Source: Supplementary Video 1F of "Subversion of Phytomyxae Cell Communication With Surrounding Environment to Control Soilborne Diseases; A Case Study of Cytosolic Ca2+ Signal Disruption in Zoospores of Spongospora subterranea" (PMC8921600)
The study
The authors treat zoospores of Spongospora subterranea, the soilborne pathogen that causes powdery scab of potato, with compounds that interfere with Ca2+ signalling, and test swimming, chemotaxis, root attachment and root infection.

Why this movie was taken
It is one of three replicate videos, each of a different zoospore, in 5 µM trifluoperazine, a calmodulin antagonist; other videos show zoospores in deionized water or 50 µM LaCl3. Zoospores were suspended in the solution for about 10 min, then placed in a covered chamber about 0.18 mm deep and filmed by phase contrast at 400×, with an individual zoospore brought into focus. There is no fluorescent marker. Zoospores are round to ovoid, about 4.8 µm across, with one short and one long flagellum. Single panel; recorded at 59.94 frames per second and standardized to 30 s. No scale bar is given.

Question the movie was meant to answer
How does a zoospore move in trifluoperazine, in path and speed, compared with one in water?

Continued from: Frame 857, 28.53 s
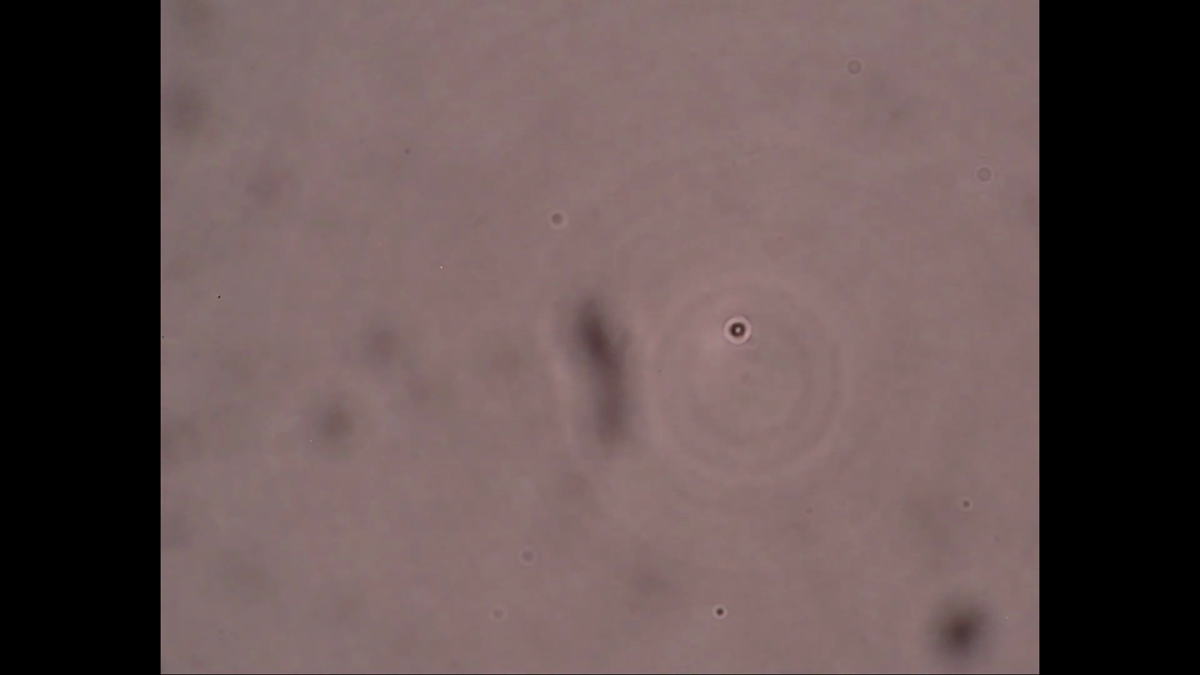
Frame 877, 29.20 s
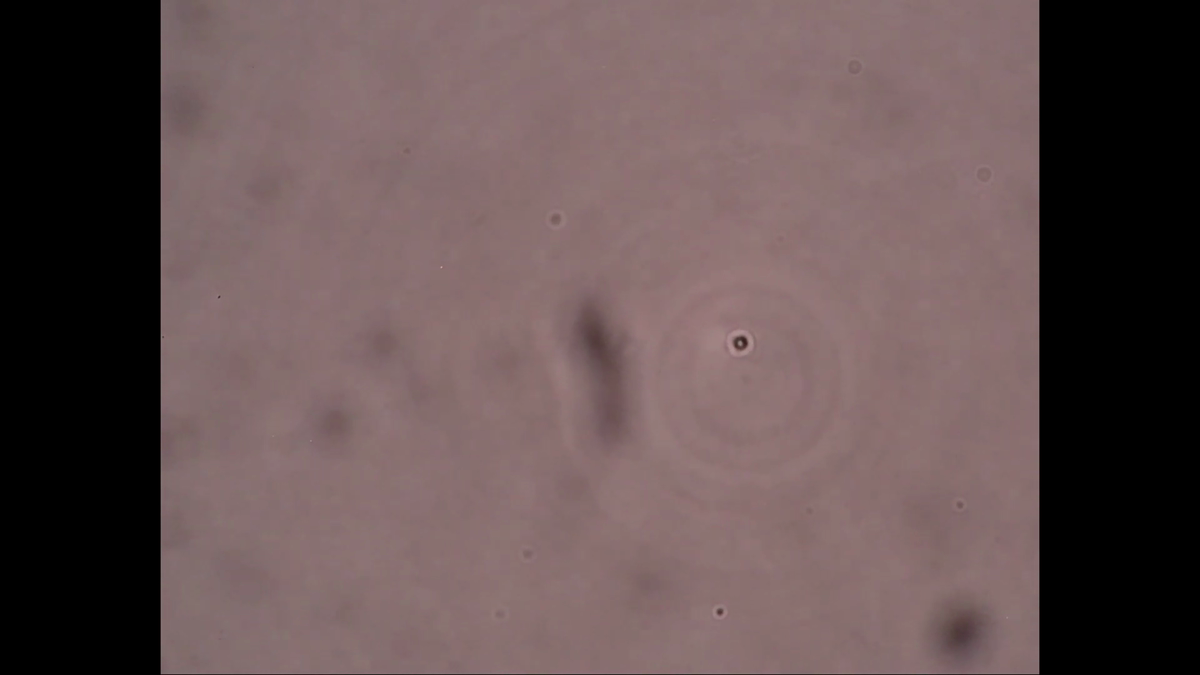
The zoospore continues circling, and its thrust is uneven within a single turn. It covers about 5 µm in 0.67 s against the roughly 0.5 µm expected from Brownian motion, while free particles share no such movement. It averages about 6 µm/s over the first 0.43 s and 9–10 µm/s over the last 0.23 s. The 5 µm/s given at 28.53 s was therefore an average over slower and faster phases, and does not show that the restarted flagella are weaker than before.

The heading swings roughly 80-90° clockwise as viewed, the usual sense and close to the earlier turning rate. The turning bias thus persists while propulsion varies, which fits a fixed beat asymmetry with fluctuating strength. A flagellar tether could also set the direction. The outline keeps the same proportions, so a roll of the body is not shown. No speck is clear beyond the cell's halo, so a visible load is not shown during this turn, though it could lie close to the body or out of focus. The loop stays on the site of the earlier ones, as a tether would predict.

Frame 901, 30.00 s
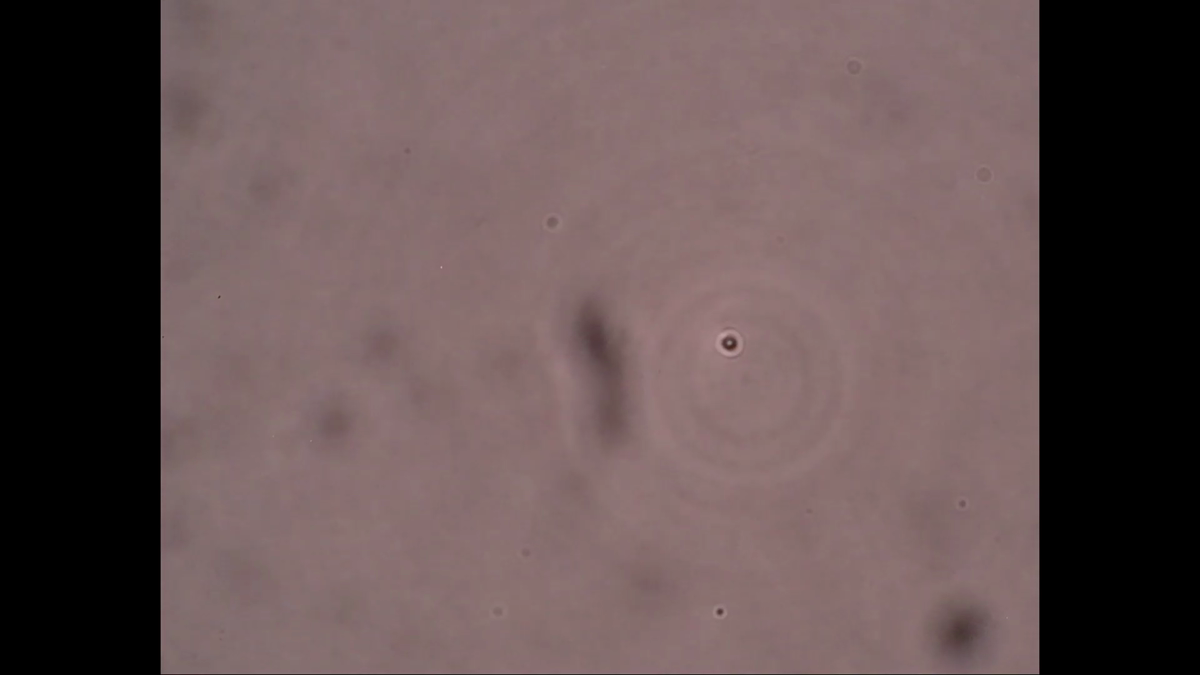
The zoospore ends the movie as it spent much of it, turning a push into a tight turn and then stalling. It covers about 5-6 µm in the first 0.53 s, near 10 µm/s, while its heading swings more than 100° clockwise as viewed. It then shifts less than 0.5 µm in the last 0.27 s, close to the roughly 0.3 µm expected from Brownian motion, so thrust has dropped or paused.

This turn is tighter and faster than the earlier 2.5 s loops, so the 29.20 s idea of a fixed asymmetry varying only in strength looks too simple: the beat asymmetry probably varies too. A rigid tether of fixed length also fits poorly, although a flexible, snagged flagellum could do this. Such a tether gains support from the place: the centre of the late loops lies only about 1 µm from that of the first, 25 s earlier, whereas Brownian drift alone would typically have moved a free cell about 3 µm. The edge remains intact.

In trifluoperazine this cell retains thrust without sustained travel. The first water zoospore swims at about 60 µm/s in loops 30 µm wide, so this cell is far slower, but the second flagellate's near-normal speed leaves the drug's role unresolved.

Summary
A *Spongospora* zoospore swims when dynein bends its two unequal flagella. In other flagellates Ca2+ tunes beat asymmetry and so steering, with calmodulin one of several sensors (PMC4415241). Here, after about 10 min in trifluoperazine, the focal cell still produced thrust but hardly travelled. It barely moved at first (0–0.4 s), then circled clockwise as viewed, in loops of about 6.5–7 µm lasting roughly 2.5 s, at about 8 µm/s with brief hesitations (to about 10 s). It slowed by 12.13 s and stayed nearly still, with small out-and-back movements, until about 21.5 s. It restarted weakly and intermittently (21.5–25 s), then resumed tight clockwise turns and brief pushes to 30 s. Its final position was only about 6 µm from its start, and its loops stayed on the same site, which favours a flexible tether, perhaps a snagged flagellum, without proving it. Its edge stayed intact, giving no sign of lysis, and its restart argues against completed encystment. A second flagellate, probably a zoospore, crossed the same medium at around 50 µm/s (18.9–24.4 s). The flagella were never resolved, so what confined the first cell remains unknown.

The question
Partly. This zoospore's path is clear: tight, mostly clockwise circling, a roughly 10 s pause and intermittent restart, with little net travel. Typical active speed was 4–9 µm/s, reaching about 10–12 µm/s over a third of a second, scaled from an assumed 4.8 µm body. Circling shows in the notes to 4.20, 8.33 and 28.53 s, the pause at 14.00–21.33 s, and the restart at 22.27–23.33 s. By comparison, the zoospore in the first video assigned to water swam at about 60 µm/s in loops about 30 µm wide. The focal cell was thus several times slower and far more confined. Another video assigned to trifluoperazine shows similar confinement within about 6 µm. The fast second cell (seen at 23.33 s) swam nearly as fast as the water cell, so the drug's role is not settled by this movie.

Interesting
1. Two cells in one drug solution behaved very differently. Sensitivity, energy reserves, age or flagellar snagging may vary between cells. The contrast is clear; its cause, and the swimmer's identity and drug exposure, are uncertain. Tracking many cells across doses, with water and solvent controls, would test this.

2. The first video assigned to trifluoperazine appears to continue this one: its field, its opening particle positions and its circling cell match the end of this movie, with the loop centre within about 1 µm. The two replicates may therefore show the same zoospore, held at one site for about a minute. I am fairly confident of the match; original recording times would settle it. A stall and restart at one site suggest a flexible tether, a persistent beat bias or both. High-speed imaging of both flagella, Ca2+ imaging and drug washout could separate these.

3. A faint speck kept company with the cell from about 13.4 s, at its edge and then 7–10 µm from its centre, and swung most of a turn clockwise around it (23.3–26.3 s). It could be debris on a flagellum, a curled flagellar tip, or a particle swept by flow. Its long stay favours attachment but does not prove it. Flagellar membrane staining or high-resolution imaging, with tracer beads to map flow, would tell.

